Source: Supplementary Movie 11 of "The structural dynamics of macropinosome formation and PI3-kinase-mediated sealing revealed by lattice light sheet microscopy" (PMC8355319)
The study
The authors film living mouse macrophages in 3D to follow the plasma membrane and PI3-kinase activity during macropinocytosis, the uptake of extracellular fluid into large vesicles (macropinosomes), with and without stimuli or inhibitors.

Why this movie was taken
To test a growth factor stimulus. A fetal liver macrophage, starved of CSF-1 for 24 h, is imaged as a baseline for 07:41, then CSF-1 (50 ng/ml) is added; imaging restarts about 1 min later, at 08:41. Mem-mNG (mNeonGreen with an Lck lipidation signal) marks the plasma membrane and vesicles derived from it; AktPH-mSc (mScarlet-I) binds PIP3 and PI(3,4)P2, the products reporting PI3-kinase activity. Left: membrane isosurface. Middle: membrane mesh with AktPH inside (magenta-hot). Right: volume intensities, membrane green, AktPH magenta, overlap whitish. Printed clock is min:s, 00:00 to 16:22; volumes were taken every 5-10 s. The matching figure's field is 49 x 60 µm. Parts of neighbouring cells are visible.

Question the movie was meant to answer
How do the cell surface, its vesicles and the AktPH signal compare before and after CSF-1, and where and when do any changes occur?

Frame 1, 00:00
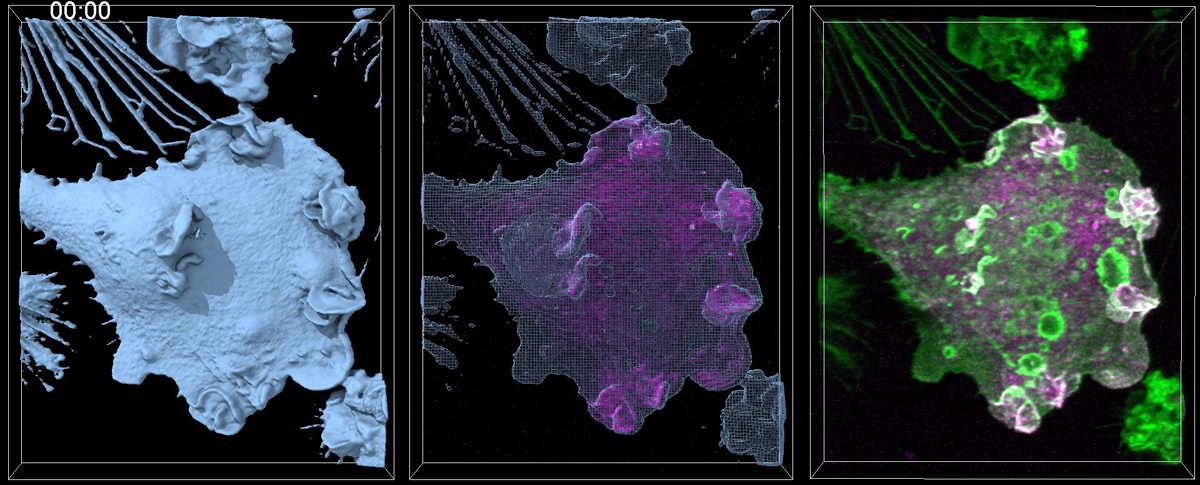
Macrophages drink constitutively. Actin pushes the plasma membrane into ruffles, and some of these fold over or curl into cups and seal fluid into macropinosomes. In macrophages generally, PI3-kinase makes PIP3 in ruffles and cups, PIP3 helps them progress to closure, and the lipid is then lost as the vesicle matures. CSF-1 activates its receptor tyrosine kinase, which engages PI3-kinase and Rac. The experiment asks how adding it to a starved cell changes the amount, place and timing of this activity.

After 24 h without CSF-1, this cell is well spread and far from quiet. Ruffles are confined to separate patches: several along the margin, some already folded into cup-like shapes, and two or so rising from the dorsal surface beside the thick cell body, probably over the nucleus. The membrane between them is nearly smooth. AktPH coincides with Mem-mNG in these ruffles, so PI3-kinase products are already concentrated there, above a diffuse, probably cytosolic pool. Inside the cell, several Mem-mNG rings a few micrometres across carry little AktPH, as expected of macropinosomes that formed earlier and have lost their PIP3, though one frame cannot show their origin. Baseline PI3-kinase signalling is therefore local and independent of added CSF-1.

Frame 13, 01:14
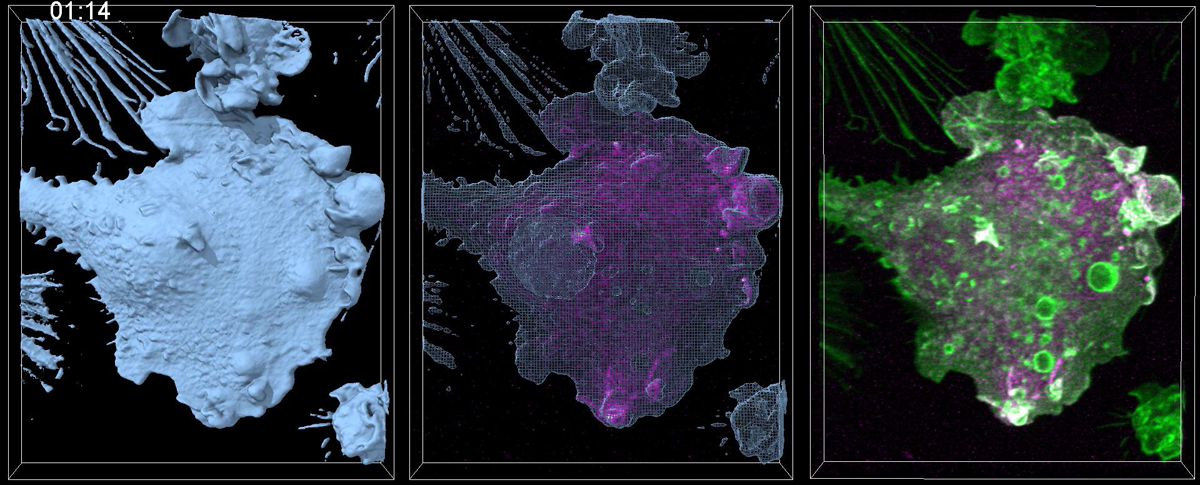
The starved cell's ruffle sites turn over within about a minute, and most keep concentrated PI3-kinase products only while their membrane is folded. Over the nucleus, seen as a round compartment that excludes AktPH, the dorsal ruffles curl into one cup with a narrowing opening by 00:37, then shrink to an AktPH-positive nub. That fits closure or collapse, and no new ring beneath it settles which.

On the margin opposite the tail, one patch spreads into two cup-like folds. By 01:14 one has become a rounded bulge, roughly 6 µm across, outlined by AktPH. It may be a macropinosome close to sealing, although an inflated ruffle could look alike. A crumpled fold at its base flattens and loses most AktPH, yet leaves a Mem-mNG-rich clump with a few AktPH spots. Flattening can therefore mean either failure or uptake.

In the lower lobe, two AktPH-rich folds brighten, one as an open cup, and crumple to compact clusters by 01:14. Near the neighbouring cell, a ruffle gives way to a smooth lamella with little AktPH, so protrusion does not need a strong PIP3 patch.

The large AktPH-poor vesicles persist, and one rounds up, consistent with older macropinosomes.

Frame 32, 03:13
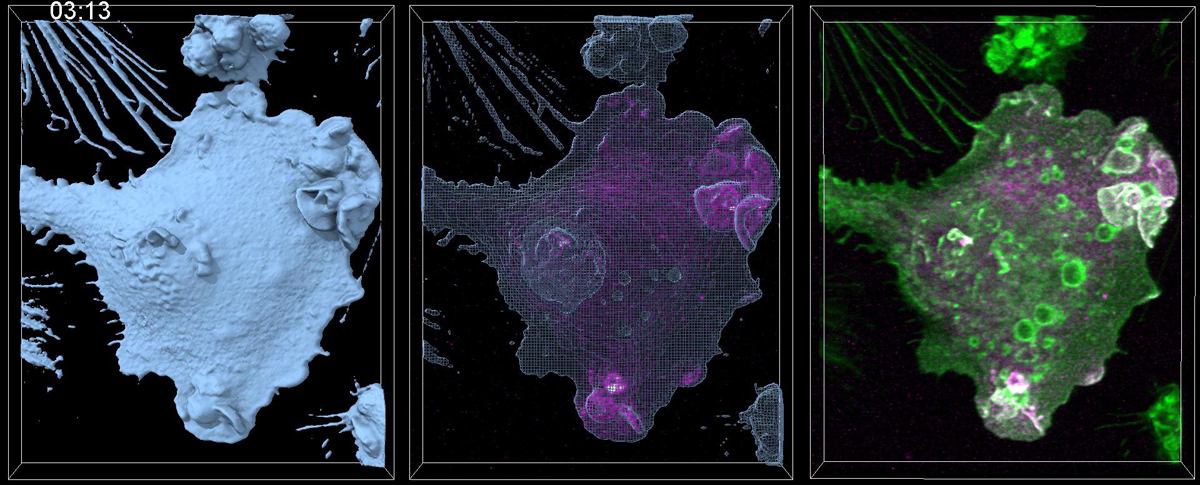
The starved cell now turns some baseline folds into macropinosomes. Beside the rounded bulge, the Mem-mNG-rich clump opens into an AktPH-poor ring by about 01:40 and stays beneath a smooth surface. The ring is in place before the bulge crumples (by 01:52), so it comes from the fold at the bulge's base; the bulge itself enters as no vesicle of its own size.

Higher on the flank, the surface over another fold smooths by 02:36 while an AktPH-rich ring about 4 µm across remains beneath. Its AktPH fades towards the surroundings by 03:13 while its Mem-mNG outline persists, as expected of a sealed macropinosome losing PIP3. Nearby, a fold forms a dome by 02:54, then reopens as thin-walled, AktPH-rich cups by 03:13.

The dorsal nub regrows into a sheet with little AktPH at times, so membrane folding and PIP3 are not strictly locked. In the lower lobe, the clusters send slender AktPH-rich streaks a few micrometres inward around 01:30, of unknown nature. A fold then rounds into a cup, with a compact AktPH-rich ring beside it, possibly a fresh macropinosome.

The largest older vesicle moves inward and shrinks somewhat, flattening the surface above it. Two others come into near contact without visible fusion.

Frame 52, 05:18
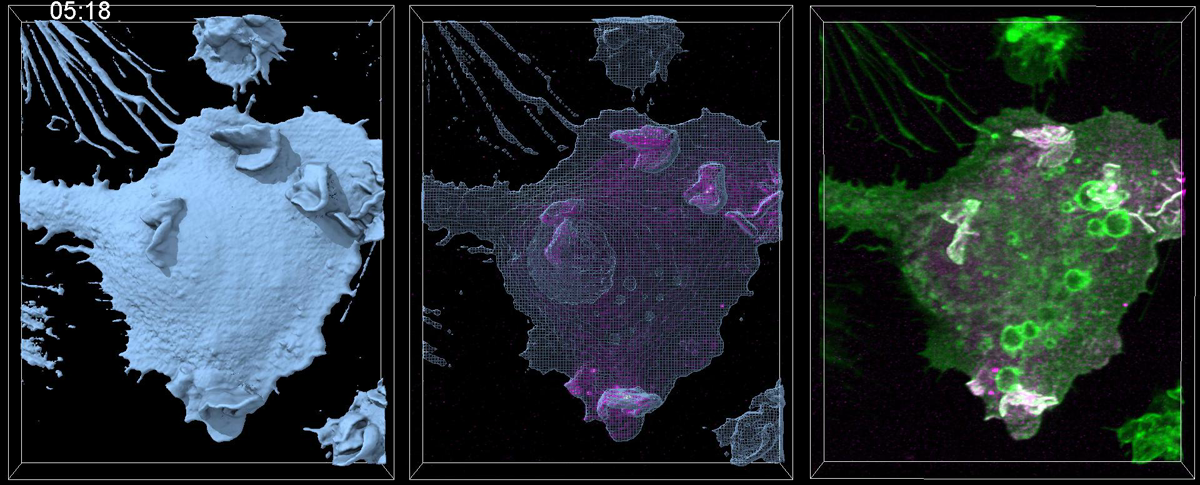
The starved cell completes and merges baseline macropinosomes. The ring on the upper flank loses its last excess AktPH by about 03:35, rounds up and persists at roughly 4 µm with a strong Mem-mNG outline. A second ring within the flank cups follows, becoming AktPH-poor by about 04:20. The ruffles above them crumple by 03:57 and thin to a single upright sheet by 04:34, so this site is producing vesicles, although the moment of sealing is not resolved.

In the lower lobe, the compact AktPH-rich ring shrinks to about 2 µm and dims within about a minute of becoming distinct. It lies against a larger AktPH-poor vesicle, which elongates and then becomes a single ring by 04:15, probably by fusing with it.

Along the margin facing the neighbour, a row of AktPH-positive ruffles forms by 04:15. It moves inward behind a smooth, AktPH-poor lamella and breaks into separate clusters. One survives and opens into a broad, cup-like fold by 05:18. The dorsal site goes nearly flat, then regrows as an AktPH-rich sheet within about 80 s. This all precedes added CSF-1, so spontaneous bursts and uptake set a high, fluctuating baseline.

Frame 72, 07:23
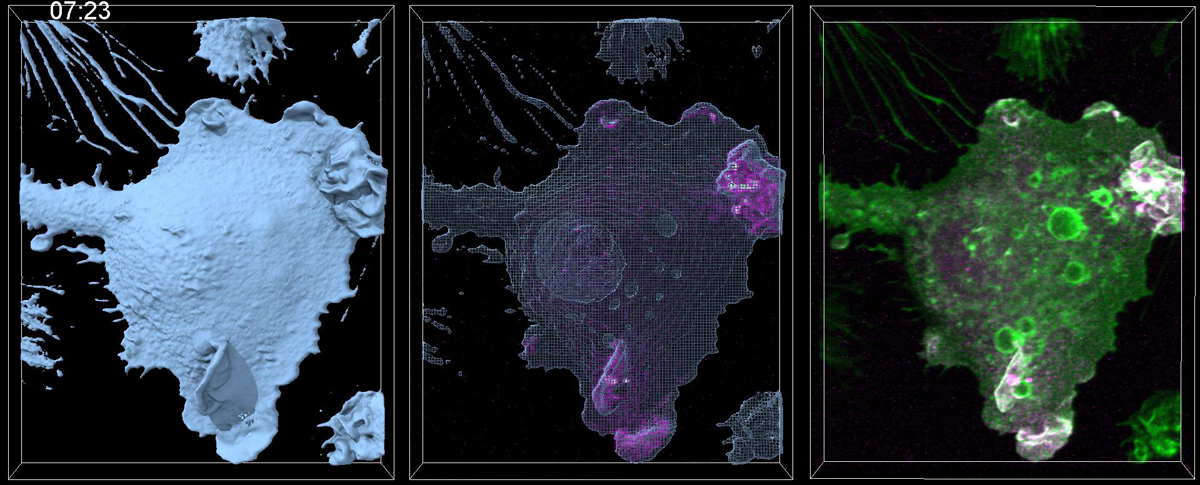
In the last two minutes or so before CSF-1, the starved cell concentrates its ruffling in two sites while others switch off. The dorsal fold curls into a C-shaped cup at 05:36 and contracts to a compact AktPH-rich nub by 06:01. The surface above flattens by 06:33, while the nub beneath keeps AktPH for a few seconds more and then loses it, leaving a small Mem-mNG body. Uptake of a small vesicle or a collapsed fold would fit; a large vesicle would not. The broad fold facing the neighbour also flattens; small AktPH-positive ruffles return to that margin by 07:23.

On the flank, folds gather into a crumpled, AktPH-rich cluster. Two AktPH-poor vesicles beneath, about 4 and 3.5 µm across, press together at 05:55 and become one of about 5 µm by 06:01, which moves inward and persists. The sizes and timing fit fusion between macropinosomes.

In the lower lobe, the cup reopens and collapses, an AktPH-poor ring emerges beneath it by about 05:50 and persists, and new folds rise into an upright sheet. A second AktPH-rich ruffle forms at the tip. Baseline activity thus shifts between sites even without CSF-1.

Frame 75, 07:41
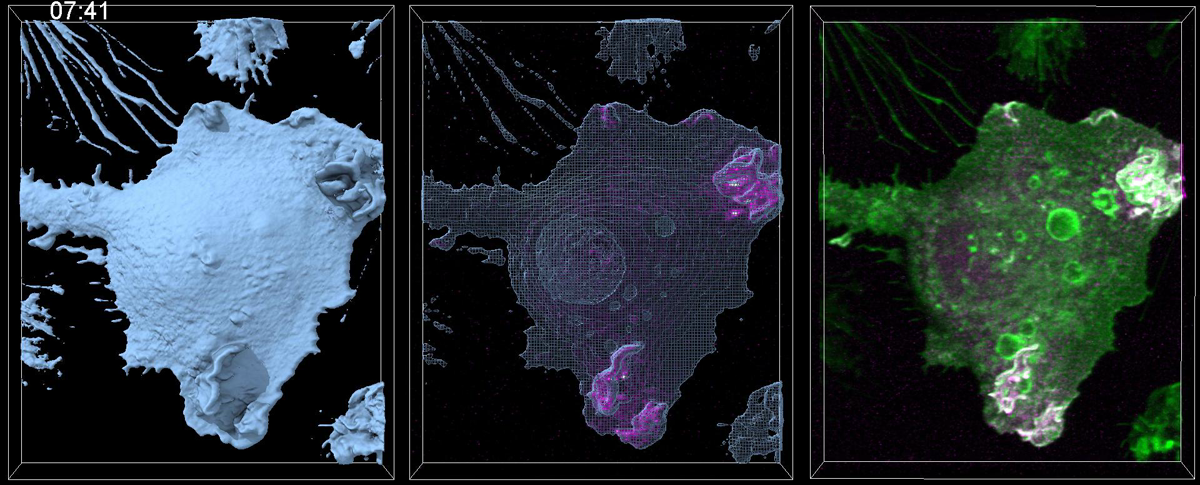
In the last 18 s before CSF-1, the starved cell keeps its two main ruffling sites active, and both become more folded. In the lower lobe, the upright sheet buckles into a wavy, curved wall while the broad ruffle at the tip contracts and crumples toward its base. AktPH stays concentrated along both, so PI3-kinase products persist as the folds change shape. They may be starting to enclose a shared space, but no continuous rim or sealing is visible, and the dark area between them is probably partly rendered shadow. On the flank, the crumpled cluster opens into a deeper, AktPH-rich cup.

Small folds with little AktPH reappear over the nucleus by 07:41, possibly an early restart of the dorsal site. The large AktPH-poor vesicle is essentially unchanged, as expected of an older macropinosome. The baseline therefore ends with strong local activity, so ruffles or PIP3 at these sites after CSF-1 would not by themselves show a response.

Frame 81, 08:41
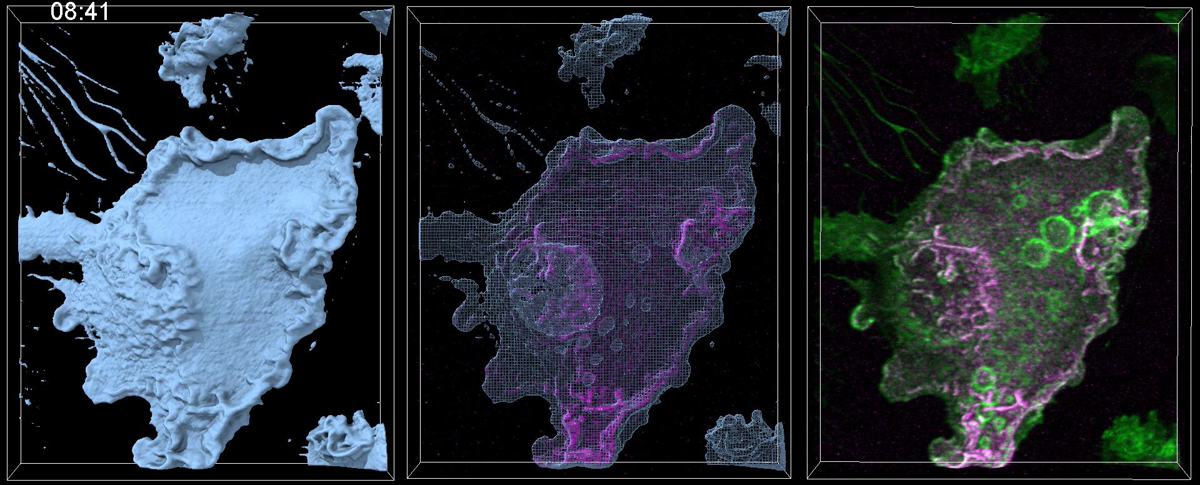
Within about a minute of CSF-1, the macrophage switches from local patches to ruffling around most of its margin. Raised, AktPH-lined folds now run along the side facing the neighbour and down the flank to the lower lobe, often set just behind a thin lamella. The edge beside the tail trades its spikes for broad, rounded lobes. The nearly flat surface over the nucleus is crumpled into AktPH-positive folds and a small cup, while the dorsal membrane between there and the margin stays smooth. Receptor signalling through PI3-kinase and Rac probably drives this; its extent exceeds any baseline burst. AktPH spreads to new sites rather than clearly brightening at the old flank cluster.

The flank and lower-lobe folds have reorganised, but the imaging gap hides whether their cups sealed. Several large AktPH-poor rings now lie near the flank, where one dominated before. They may be baseline cups that closed or older vesicles that moved or fused, so they do not yet show CSF-1-driven uptake.

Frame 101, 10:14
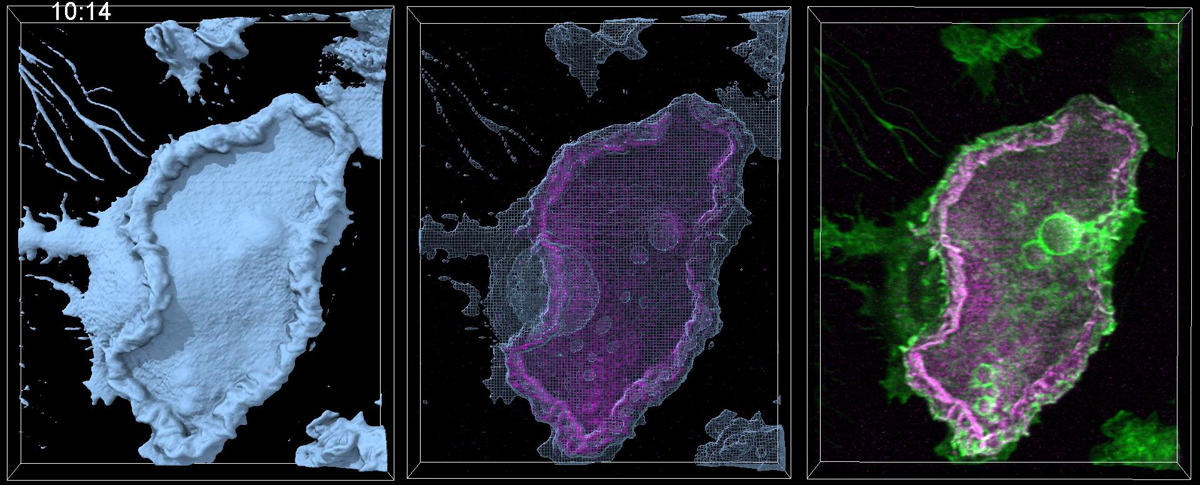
Between about one and two and a half minutes after CSF-1, the macrophage joins its separate ruffles into one continuous circular ruffle. The crumpled folds over the nucleus resolve into a curved wall by 09:12. By 09:30 this wall links with the marginal ruffles, then thickens into a rim roughly 30 by 50 µm that crosses above the nucleus and leaves the tail side outside. The AktPH-lined flank folds flatten by 09:12 and leave a Mem-mNG-rich, AktPH-poor cluster beneath the rim, probably young macropinosomes or collapsed folds.

AktPH lines much of the rim and fills it diffusely, but has almost vanished from the tail side. Cell thickness is unlikely to explain this alone, because the thick nuclear region lies partly on the dim side. The rim probably bounds a dorsal PIP3-rich domain, with actin assembling at its edge and the domain drawing probe from the rest of the cell. Spikes beyond the rim are probably retraction fibres left as the margin pulls in.

The enclosed area remains open. Near the flank, two of a chain of three AktPH-poor vesicles merge between 09:37 and 09:43 through an elongated shape that rounds to about 6 µm, leaving a smaller companion. This looks like macropinosome fusion.

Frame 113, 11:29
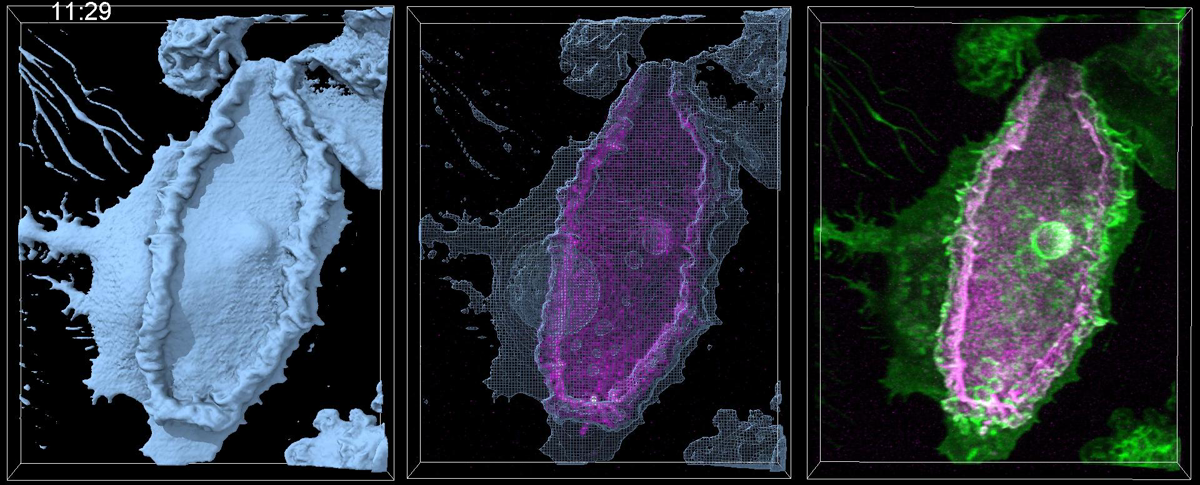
The macrophage is now pulling its circular ruffle inward from the sides, concentrating PI3-kinase products in a narrower dorsal domain. The ruffle's width falls from about 30 to 24 µm, mostly by 11:04, while its length stays near 50 µm. Its bulging tail-side corners move in and the indented stretch over the nucleus stays nearly fixed, so the wall straightens, as if under tension or through self-organising actin waves.

Membrane left outside, toward the tail and at the lower lobe's tip, becomes smooth and AktPH-poor. AktPH stays on the walls and diffusely within, strongest in the lower half. Where the wall has moved off part of the nucleus, AktPH drops well below its starved level although Mem-mNG does not. Thickness is therefore not the main cause, and a rim-bounded PIP3 domain that holds most of the probe is likelier. By 11:17 the walls no longer clearly meet at the upper end, so the ring is not fully continuous there, and nothing has visibly sealed.

The large vesicle persists while its companion disappears, possibly by fusion. A neighbouring cell also becomes densely folded, but it was as folded in the first minutes of the movie, so this need not be a CSF-1 response.

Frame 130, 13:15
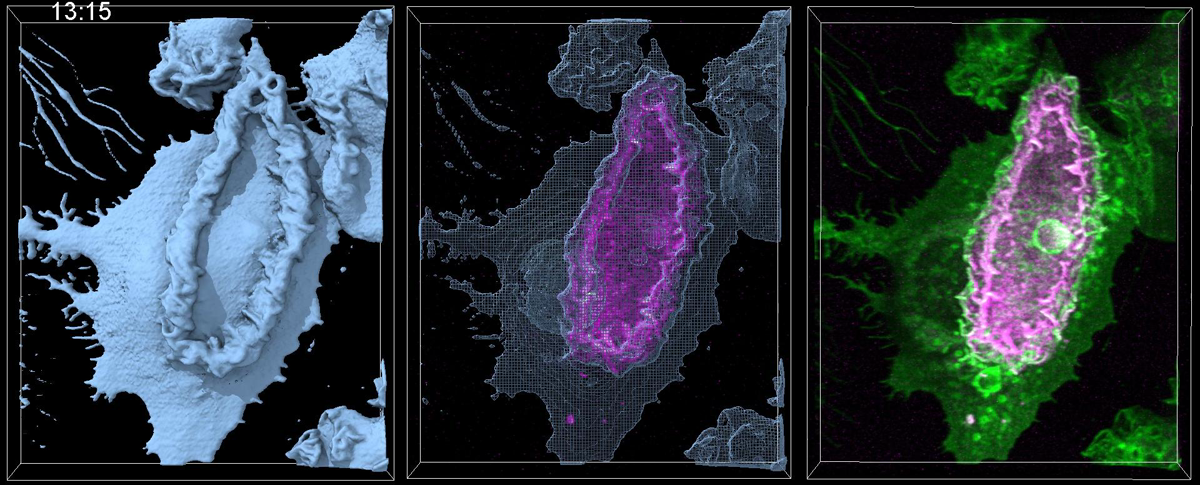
The macrophage, about five and a half minutes after CSF-1, is shrinking its circular ruffle from all sides while the rest of its surface spreads. The walls meet at the upper end by about 12:06, restoring the full ring. The ring then narrows from about 24 to 18 µm and, for the first time, clearly shortens, mainly because its lower end withdraws steadily by 7–8 µm. The tail-side wall slides off most of the nucleus.

Outside, smooth AktPH-poor lamella widens at the lower lobe and flank, so this is not whole-cell contraction. A travelling, self-organising actin ring is likelier, perhaps helped by myosin. AktPH rises within the shrinking domain and stays low behind it.

The retreating rim sheds small vesicles. One Mem-mNG-rich body, a micrometre or two across, is left in the vacated lobe by about 11:55. It turns AktPH-rich from 12:00 to 12:30, loses most of it by 12:55 with Mem-mNG unchanged, then regains it by 13:15. Persistent membrane with pulsing PI3-kinase products fits a young macropinosome better than a surface fold. Several AktPH-poor vesicles lie around it.

The upper end folds into a small loop by 13:15, but the main opening remains unsealed. The large vesicle persists beneath it.

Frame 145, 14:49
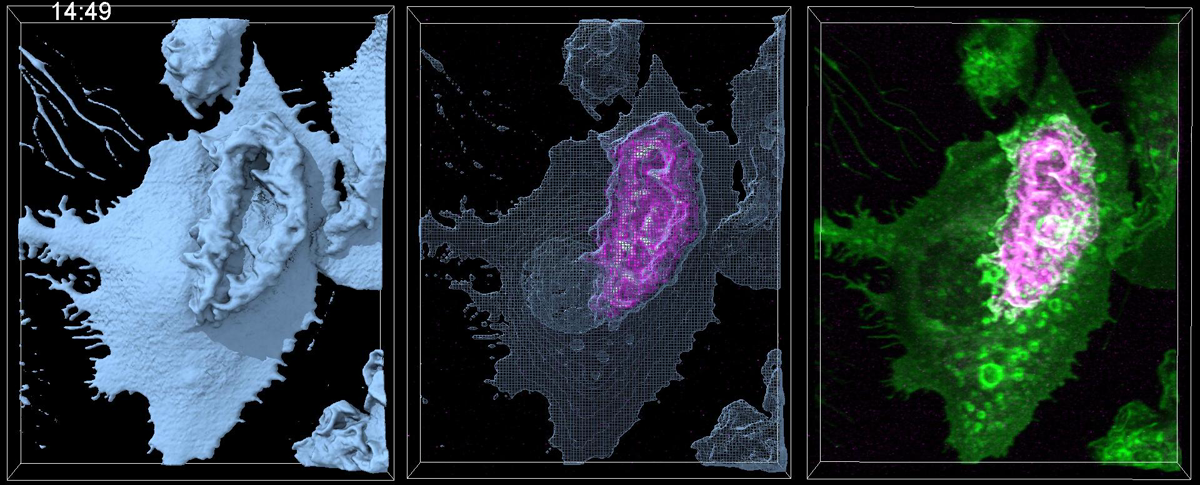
Roughly seven minutes after CSF-1, the macrophage is drawing its circular ruffle toward closure, now from both ends. The ring shortens by about a third. Its lower end keeps withdrawing, and its upper end retreats mostly after about 14:00. The tail-side wall slides almost clear of the nucleus. Smooth, AktPH-poor membrane is left behind, as expected of a travelling actin ring.

Folds now reach into the enclosed space, and by 14:36 its floor is buckled and the opening is much narrower. Probably the same membrane is being crowded into less area while actin also pushes inward. AktPH fills the domain more densely; folding alone could raise that signal, so higher PI3-kinase activity is not shown. The opening remains visible, so one large closure, several smaller ones or collapse are all possible.

The lower lobe's vesicle ends its second AktPH pulse by 13:34, while its Mem-mNG body persists in place for at least another 40 s. This fits a small sealed macropinosome losing PIP3, probably formed at the ring's edge. More AktPH-poor vesicles lie in the vacated lobe, perhaps made in the same way or merely uncovered. The large vesicle persists beneath the folds.

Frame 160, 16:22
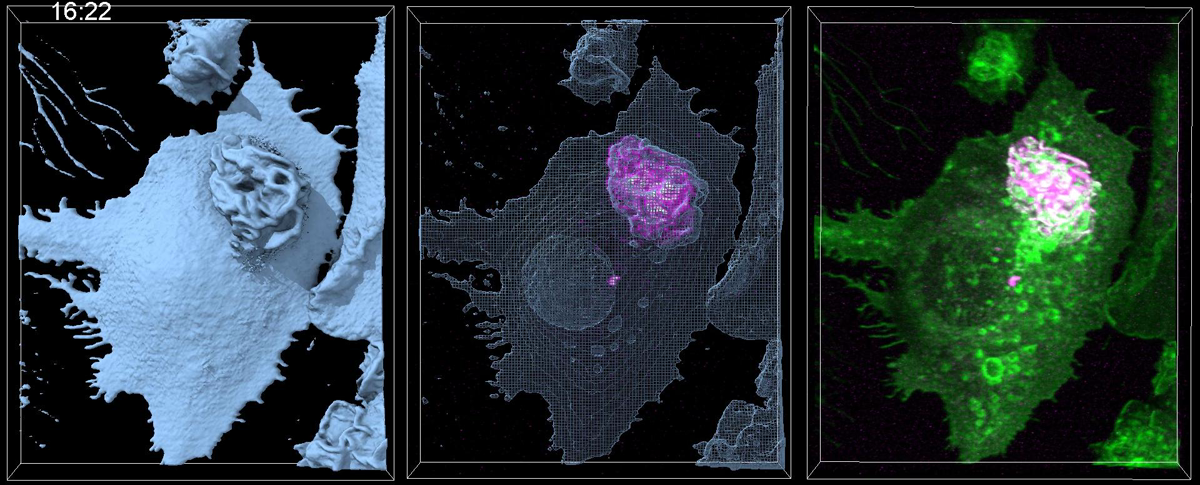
About eight and a half minutes after CSF-1, the macrophage has condensed its circular ruffle into one compact dorsal knot. Its length falls by nearly half, from about 29 to 16 µm, mainly because the lower end withdraws fully off the nucleus. The single opening breaks up as folds meet across it, leaving several small pits by 16:22. This favours crumpling and perhaps several small closures over one giant macropinosome, though no sealing is resolved in the knot. The large vesicle stays visible beneath it until about 16:00 and can no longer be picked out at the end.

AktPH stays dense in the knot, so PI3-kinase products persist to the end, while the vacated surface is smooth and AktPH-poor. Just behind the retreating end lies a Mem-mNG-rich, AktPH-poor cluster, probably young vesicles or collapsed folds that have lost PIP3. An AktPH spot at the tip of the trailing fold separates beside the nucleus by 15:51. It dims at 16:04 and brightens again, the same pulsing seen in the lower lobe's vesicle, so it may be a fresh macropinosome.

CSF-1 thus appears to reorganise scattered, independent baseline patches into one cell-scale ruffle that contracts over minutes and leaves at least one likely macropinosome in its wake; how much extra fluid it took up remains unshown.

